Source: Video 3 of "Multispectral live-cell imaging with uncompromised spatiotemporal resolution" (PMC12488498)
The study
The authors build an eight-camera module that splits fluorescence by wavelength, and an iterative algorithm (Richardson-Lucy spectral unmixing) that computes one image per fluorophore from the eight views. They test both on living cells.

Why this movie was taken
It is one of the tests on a spinning-disk confocal microscope. Living human U2OS cells, at 37 °C, are transfected with one plasmid (ColorfulCell) encoding six fluorescent proteins, each sent to a different compartment. No drug or other treatment is described. Colours are assigned after unmixing and are not the true emission colours: nuclei purple (TagBFP), plasma membrane blue (Cerulean), mitochondria red (mAzamiGreen), Golgi green (Citrine), endoplasmic reticulum (ER) tan (mCherry), peroxisomes magenta (iRFP670). All are excited together and recorded simultaneously. Single panel, colour merge; 50 frames, clock 0 to 735 s, so about 15 s apart. This appears to be 2D time-lapse, but the text does not state it for this file. A scale bar is drawn; its length is not given for this movie.

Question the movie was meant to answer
How do the six labelled compartments appear when imaged and unmixed together, and what does each do over about 12 min?

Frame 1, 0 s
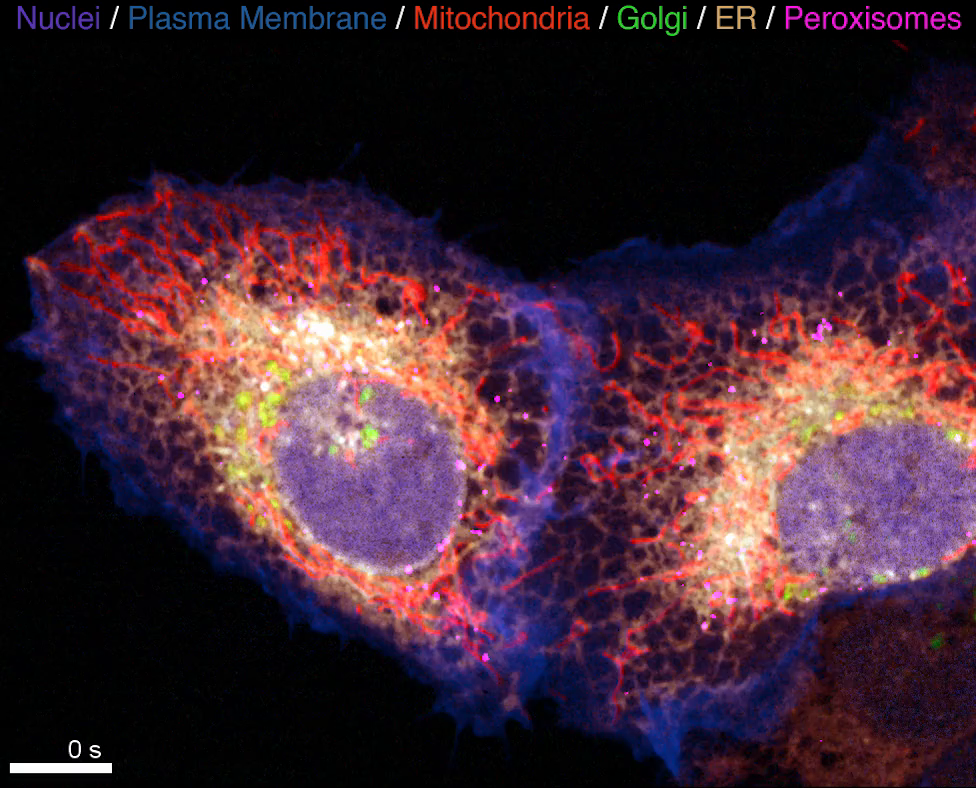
Two neighbouring U2OS cells, a human osteosarcoma line, are interphase and well spread, with each nucleus ringed by crowded organelles. The ER runs as one continuous membrane system from the mCherry-marked rim around the nucleus, through a dense perinuclear zone, into a polygonal network of tubules in the thin periphery. In the left cell, mitochondria extend as long filaments toward the far edge; in its neighbour many are shorter and curved, so neither population looks wholesale fragmented. In cells like these, microtubule motors carry mitochondria and peroxisomes, and ER tubules slide and fuse.

The Golgi marker lies in separate patches beside the nucleus rather than one compact ribbon, perhaps because this optical section cuts a folded ribbon, or because overexpression has dispersed it. Some Golgi, ER and mitochondrial signal overlies the left nucleus, probably in a nuclear groove or just above it. Peroxisomes are scattered puncta, with a small cluster in the right cell. Cerulean marks fine protrusions at free edges and a bright band where the cells meet, probably overlapping or upright membrane. A dimmer cell below presumably expresses little plasmid.

With no treatment, the movie probes baseline behaviour: which compartments remodel, travel or hold still, sampled every 15 s.

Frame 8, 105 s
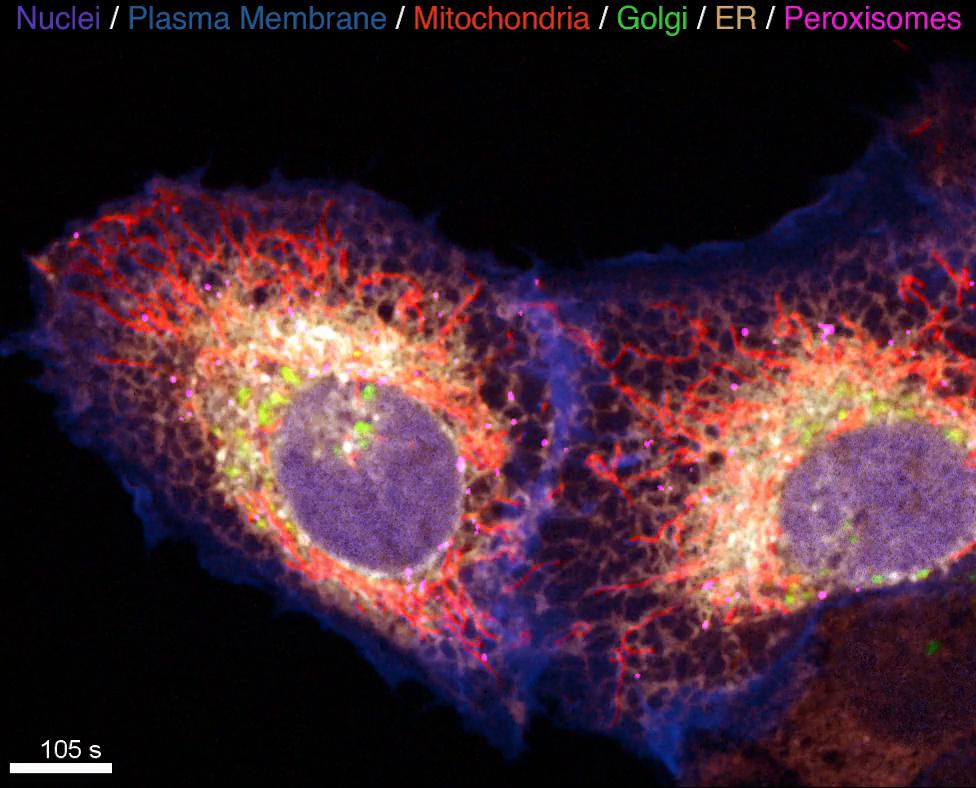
Over these 105 s the cells remodel their edges and redistribute thin peripheral organelles while their centres hold still. Both nuclei and the main Golgi patches keep their places, including the patches overlying the left nucleus, so the Golgi is not visibly scattering further.

In the right cell near the contact, the mitochondria change shape and route: curved filaments give way to longer, differently angled ones, probably through motor-driven sliding and bending along microtubules. At this sampling, fusion and fission cannot be separated from filaments crossing or leaving the section. The peripheral ER stays connected while its polygons change outline. A peroxisome appears at the left cell's far rim by 30 s and stays at the end of a mitochondrion there, having travelled in or entered focus; others stay by the nucleus, and the right cell's cluster persists.

The Cerulean-marked membrane is also active. The right cell's free upper margin falls back into a concave arc beside the contact, probably as its actin-rich edge withdraws. The left cell does the opposite along its lower border: it gains ground there, and the separate spikes at the lower junction fill in and extend as one pointed protrusion. The contact band keeps its width but dims in its lower half, perhaps because less membrane stands upright in the section there.

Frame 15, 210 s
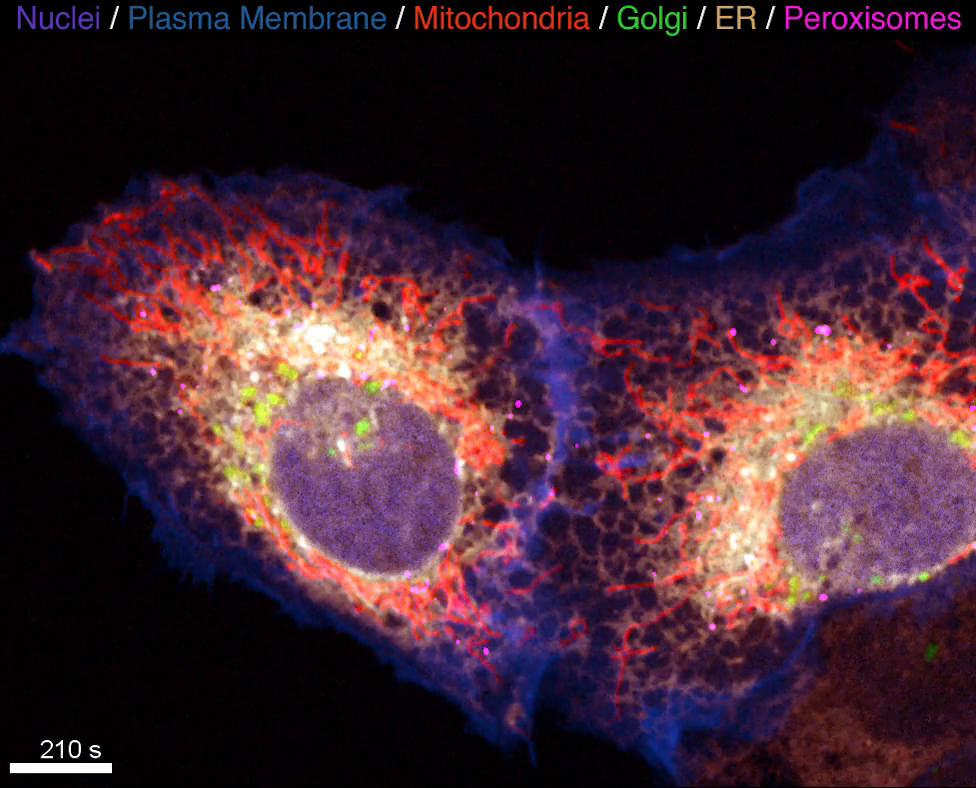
The cells now shift membrane from one edge to another, which suggests local protrusion and retraction rather than directed migration, since both nuclei and most Golgi patches stay put. The right cell's upper margin behaves differently along its length: beside the contact it keeps falling back, while a stretch farther away pushes out, probably driven by branched actin. The left cell bulges near the contact, so the two cells trade ground there. Its lower margin pulls in along some stretches, leaving thin spikes that could be retraction fibres, but beneath the nucleus it throws out a fringed lamella from about 165 s.

Beside the left nucleus, facing the neighbour, mitochondria draw together into a rounder, denser clump. Gathering by transport or local folding could explain this; actual fusion is unproven. A thin mitochondrion also comes into view across the nucleus's upper edge by about 135–150 s, so it slid there or rose into focus.

Peroxisomes vary in mobility: the one at the left cell's far rim dims and is gone by 210 s, so it probably left the section, whereas the right cell's cluster persists and tightens. Two round, unlabelled gaps in the left cell's ER persist, perhaps vacuoles or lipid droplets.

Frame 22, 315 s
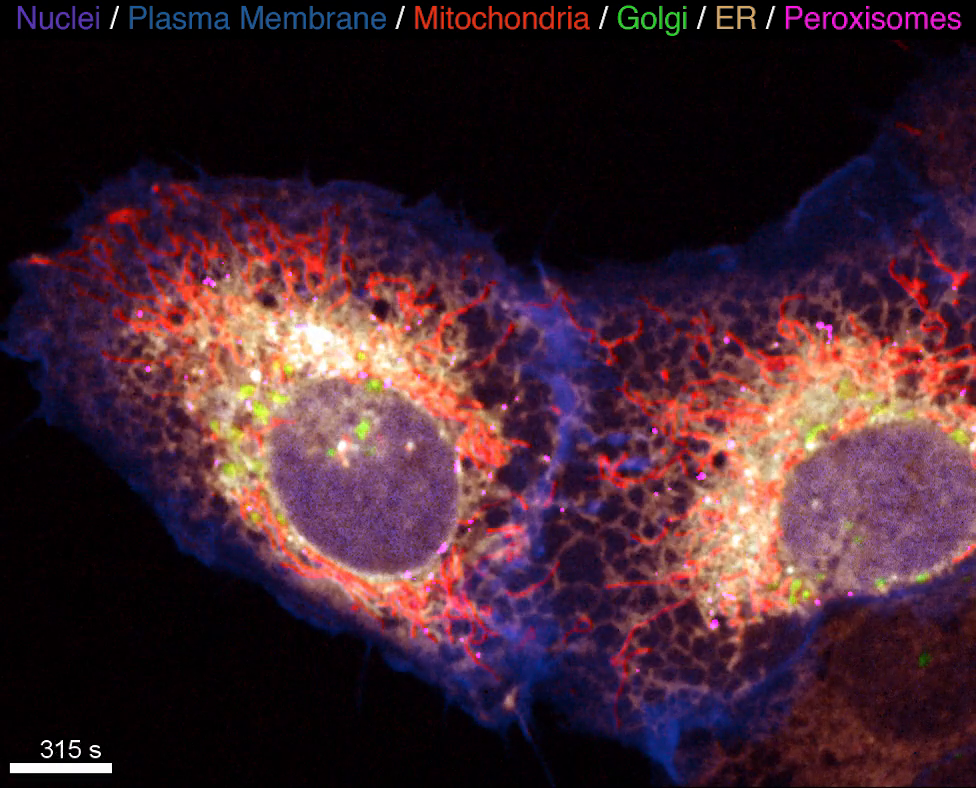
The left cell extends its far edge, turning a margin with a single spike into a broad Cerulean-marked lamella. Actin-driven protrusion is the likely cause, but the nucleus stays put, so this is still local spreading. Mitochondria do not fill the new rim, suggesting that membrane and actin advance before organelles follow. One mitochondrion just behind it bends into a U by 240 s, and its arms close into a short, thick body by about 285 s, so folding rather than swelling explains its new shape. Below the contact, the membrane draws out a longer, thin fibre, consistent with retraction from an adhesion.

The mitochondrial clump beside the left nucleus loosens into an irregular, branched group, favouring reversible gathering over lasting fusion. The right cell's peroxisome cluster also separates into distinct puncta by 300 s, so its members had not merged.

Over the left nucleus, a bright spot of mixed signal appears near the rim by 270 s and moves inward, then slows. It could be a vesicle or lysosome above the nucleus. The thin mitochondrion that came into view there remains, though shorter, so it may be sliding out from over the nucleus or tilting out of the section. The Golgi patches barely move.

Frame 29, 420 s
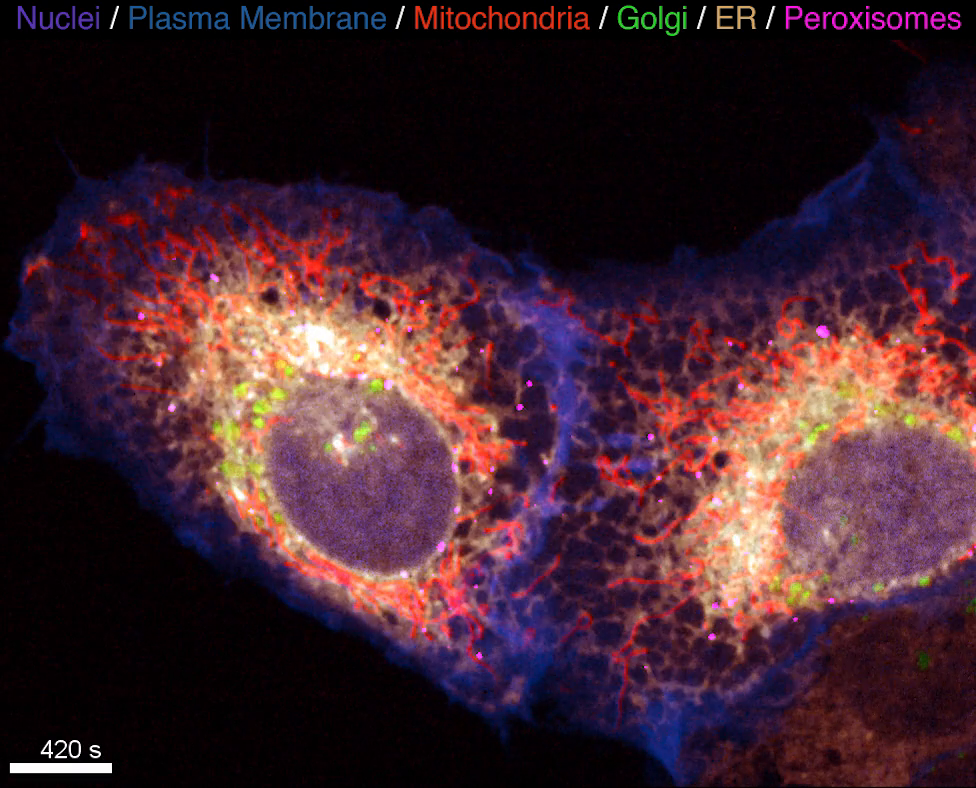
The left cell keeps spreading: the upper part of its far edge advances until about 405 s and has only just begun to fall back by 420 s, while the tip below it stops. The same cell loses its long lower retraction fibre, consistent with detachment or withdrawal, while new fine spikes, probably filopodia, rise from its upper margin.

The right cell's peroxisome cluster gathers again: its separate puncta become one compact body by 330 s and stay that way. This second gathering favours reversible tethering or convergence on shared tracks over membrane fusion. In the left cell beside the contact, two peroxisomes already in view before this interval sit at either end of a thin ER strand by 390 s and drift together toward the upper contact. Their linkage to one strand suggests ER attachment; in human fibroblasts, losing the ER–peroxisome tether protein ACBD5 makes peroxisomes move more (PMC5294785).

The ER mesh opens around them, leaving a larger ER-poor space next to the Cerulean-marked contact band, which bows toward the right cell and broadens near its top, probably as membrane overlap increases. In the right cell, a mitochondrion near the contact adopts a hook by 360 s and keeps it. Both nuclei and the main Golgi patches stay put.

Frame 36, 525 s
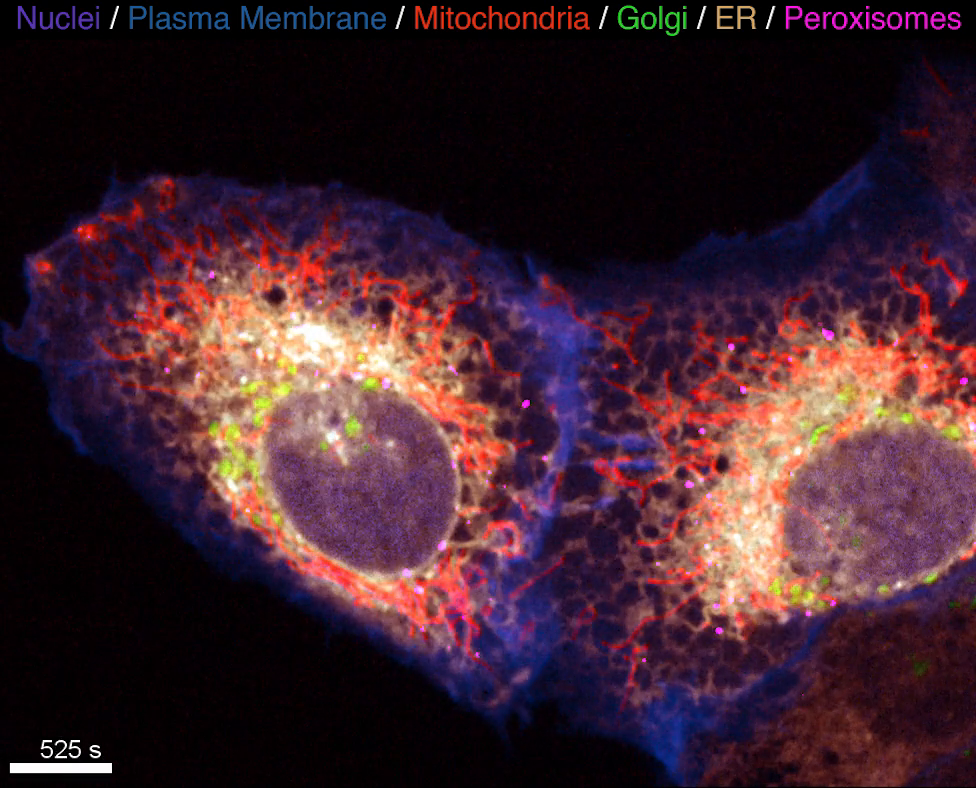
The left cell now withdraws the upper part of its far edge while a lower tip still reaches outward, so the earlier spreading was local and reversible. The thin spikes on its upper margin also disappear, consistent with filopodial turnover. Mitochondria that lay behind the lamella end up almost at the rim, mainly because the membrane retracts to them. Some tighten into bright, compact bodies, probably by folding or rounding, though swelling cannot be excluded. A peroxisome comes into view against one of them at 450 s and stays there, dimmer by 525 s, perhaps brought along the same microtubule tracks; a functional contact is unproven.

Beside the contact, the two peroxisomes are still apart at 435–450 s, touch by 465 s and then travel as a close couple, sometimes seen as one body and sometimes as two. This is association of two organelles already present, not division of one. Nearby, a mitochondrion curls into a clear loop. The Cerulean-marked fingers that have lain across the right cell near the contact since about 255–315 s persist, probably as protrusions or folds where the cells overlap.

At the lower pole of the right nucleus the Golgi marker spreads into more patches than before, perhaps as stacks enter the section. Nuclei and the other main Golgi patches remain in place.

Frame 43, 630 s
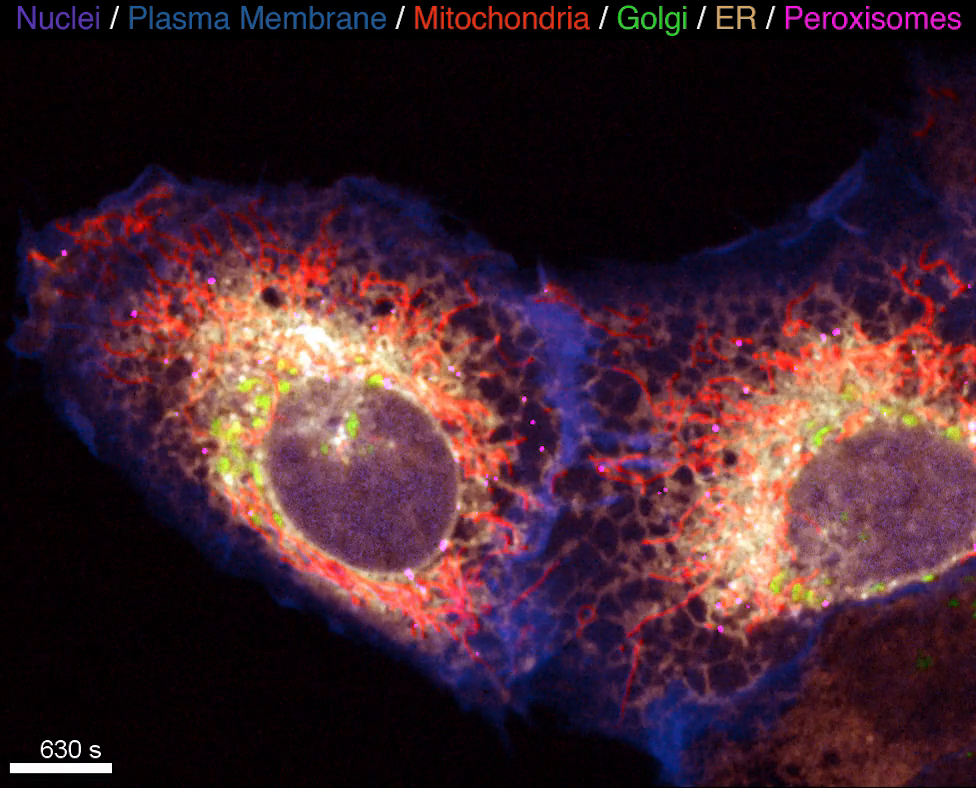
The left cell reverses its withdrawal: its upper margin pushes out again in uneven lobes, probably by actin-driven ruffling. The mitochondria stranded near the rim open from compact bodies into short filaments and a branched group. That reversal favours folding over lasting swelling or fragmentation. The peroxisome at this rim stays against the mitochondria until about 585 s, then moves away from them toward the next mitochondrion at the tip, nearing it by 630 s. It dwelt there for over two minutes before this short run, so its attachment was probably a temporary hold.

Beside the contact, the peroxisome couple is clear at 570–585 s and comes apart by 600 s. By 630 s three puncta lie along a line, because a third, which had sat near the contact's lower part, moves up to join them. All three were already present, so no division is needed to explain them. The right cell's cluster also loosens by 570–585 s and parts into two.

The mitochondrial loop beside the contact opens, while in the right cell another mitochondrion bows around an enlarged ER polygon, perhaps constrained by the same tracks. The upper contact band widens, suggesting more membrane overlap. A thin mitochondrion now lines the left nucleus beside the Golgi, which stays in place with both nuclei.

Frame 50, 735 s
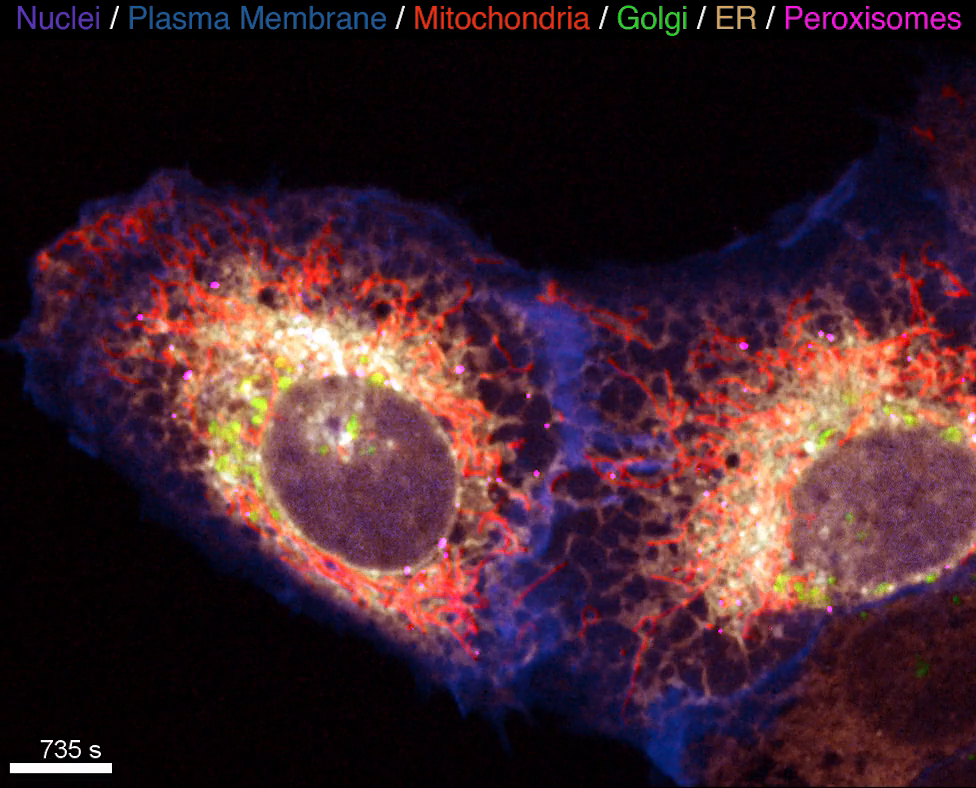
The left cell continues to exchange protrusion for withdrawal along its far edge. The upper rim draws in and the margin below spreads, filling in between fine spikes that had bridged a gap there. The tip between becomes a thin spike, while the nearby mitochondria now lie along the rim in an arc. The peroxisome that had visited the tip flickers in and out of view from 660 s and is absent at 735 s, which fits movement through the focal section.

Beside the contact, three peroxisomes are repeatedly visible, with one or another dropping out briefly. That favours separate neighbours moving through the section over ongoing fission. Closer to the left nucleus, two peroxisomes press together at about 675 s but are distinct again by 690 s, a brief close approach rather than a merger. The right cell's cluster stays parted.

In the right cell, the mitochondrion bowed around an ER polygon gives way to a straighter, diagonal filament, so that arrangement was transient. Round ER gaps persist in both cells. Over these 12 min, thin peripheral organelles and membrane remodel continually, while the nuclei and most Golgi patches remain nearly fixed.

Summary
These interphase U2OS cells hold a stable centre while remodelling their periphery. Nuclei and most Golgi patches hardly move from 0 to 735 s; the nuclei drift slightly apart, by less than about a tenth of a nuclear length, and only the Golgi at the lower pole of the right nucleus gains visible patches. Around them, the ER stays a continuous network whose tubules keep rearranging, probably by sliding and fusing along microtubules as in other cells. The plasma membrane protrudes and withdraws locally: the left cell's far edge spreads from about 225 to 405 s, retracts by 510 s, pushes out again until about 615 s and draws in by 735 s. At the contact the left cell bulges as the right cell's free margin falls back, and the contact band shifts slightly toward the right cell and roughly doubles in width near its top. With nuclei nearly still, this is edge exploration rather than migration.

Mitochondria bend, gather and loosen. A clump beside the left nucleus at 210 s opens by 315 s, one filament is seen folding into a thick body by 285 s, and compact bodies near the rim at 525 s become filaments by 630 s, favouring reversible folding over lasting fragmentation. Peroxisomes linger, pair, part or leave focus. Probably motors and tethers drive these movements; neither is labelled.

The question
The movie answers it partly. At 0 s the compartments already have distinct forms: oval nuclei, patchy Golgi, filamentous mitochondria, polygonal ER, punctate peroxisomes and membrane outlining edges and the contact. Comparing 0, 210, 420, 525 and 735 s shows clearly that nuclei and most Golgi stay nearly fixed while the others remodel.

It cannot settle mechanisms. Fifteen-second sampling in what appears to be one plane leaves fusion, fission and contact unproven. Mixed signal over the left nucleus may be overlap or imperfect unmixing, with no single-label control here. Nuclear TagBFP falls by nearly half by 735 s while Cerulean in the contact band does not, more likely through bleaching than protein loss.

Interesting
1. The right cell's peroxisome cluster is several puncta at 0 s, compact at 210 s, separate by 300 s, compact again from 330 s, and parted from about 585 s. Beside the contact, two peroxisomes likewise meet at 465 s and part by 600 s. Reversible tethering or shared tracks could explain this. I am confident of the pattern, not the cause. Fast 3D tracking with labelled microtubules, before and after nocodazole, would test it.

2. Peripheral ER polygons average roughly a fifth larger late than early near and below the contact and at the left cell's far side, but not consistently below the right nucleus. Tubule loss, stretching, or stress from light or overexpression could explain it; the image also loses sharpness, which alone can mimic part or much of the change. Confidence is low to moderate. Measure polygon area in volumes at several light doses and expression levels.

3. Cerulean-marked signal lies inside the right cell near the contact from 0 s, resolves into fingers by about 255–315 s and remains at 735 s. These may be interdigitating protrusions or membrane folds. Their persistence is fairly clear; their owner is not. Label each cell's membrane differently, then use 3D imaging or correlative electron microscopy.

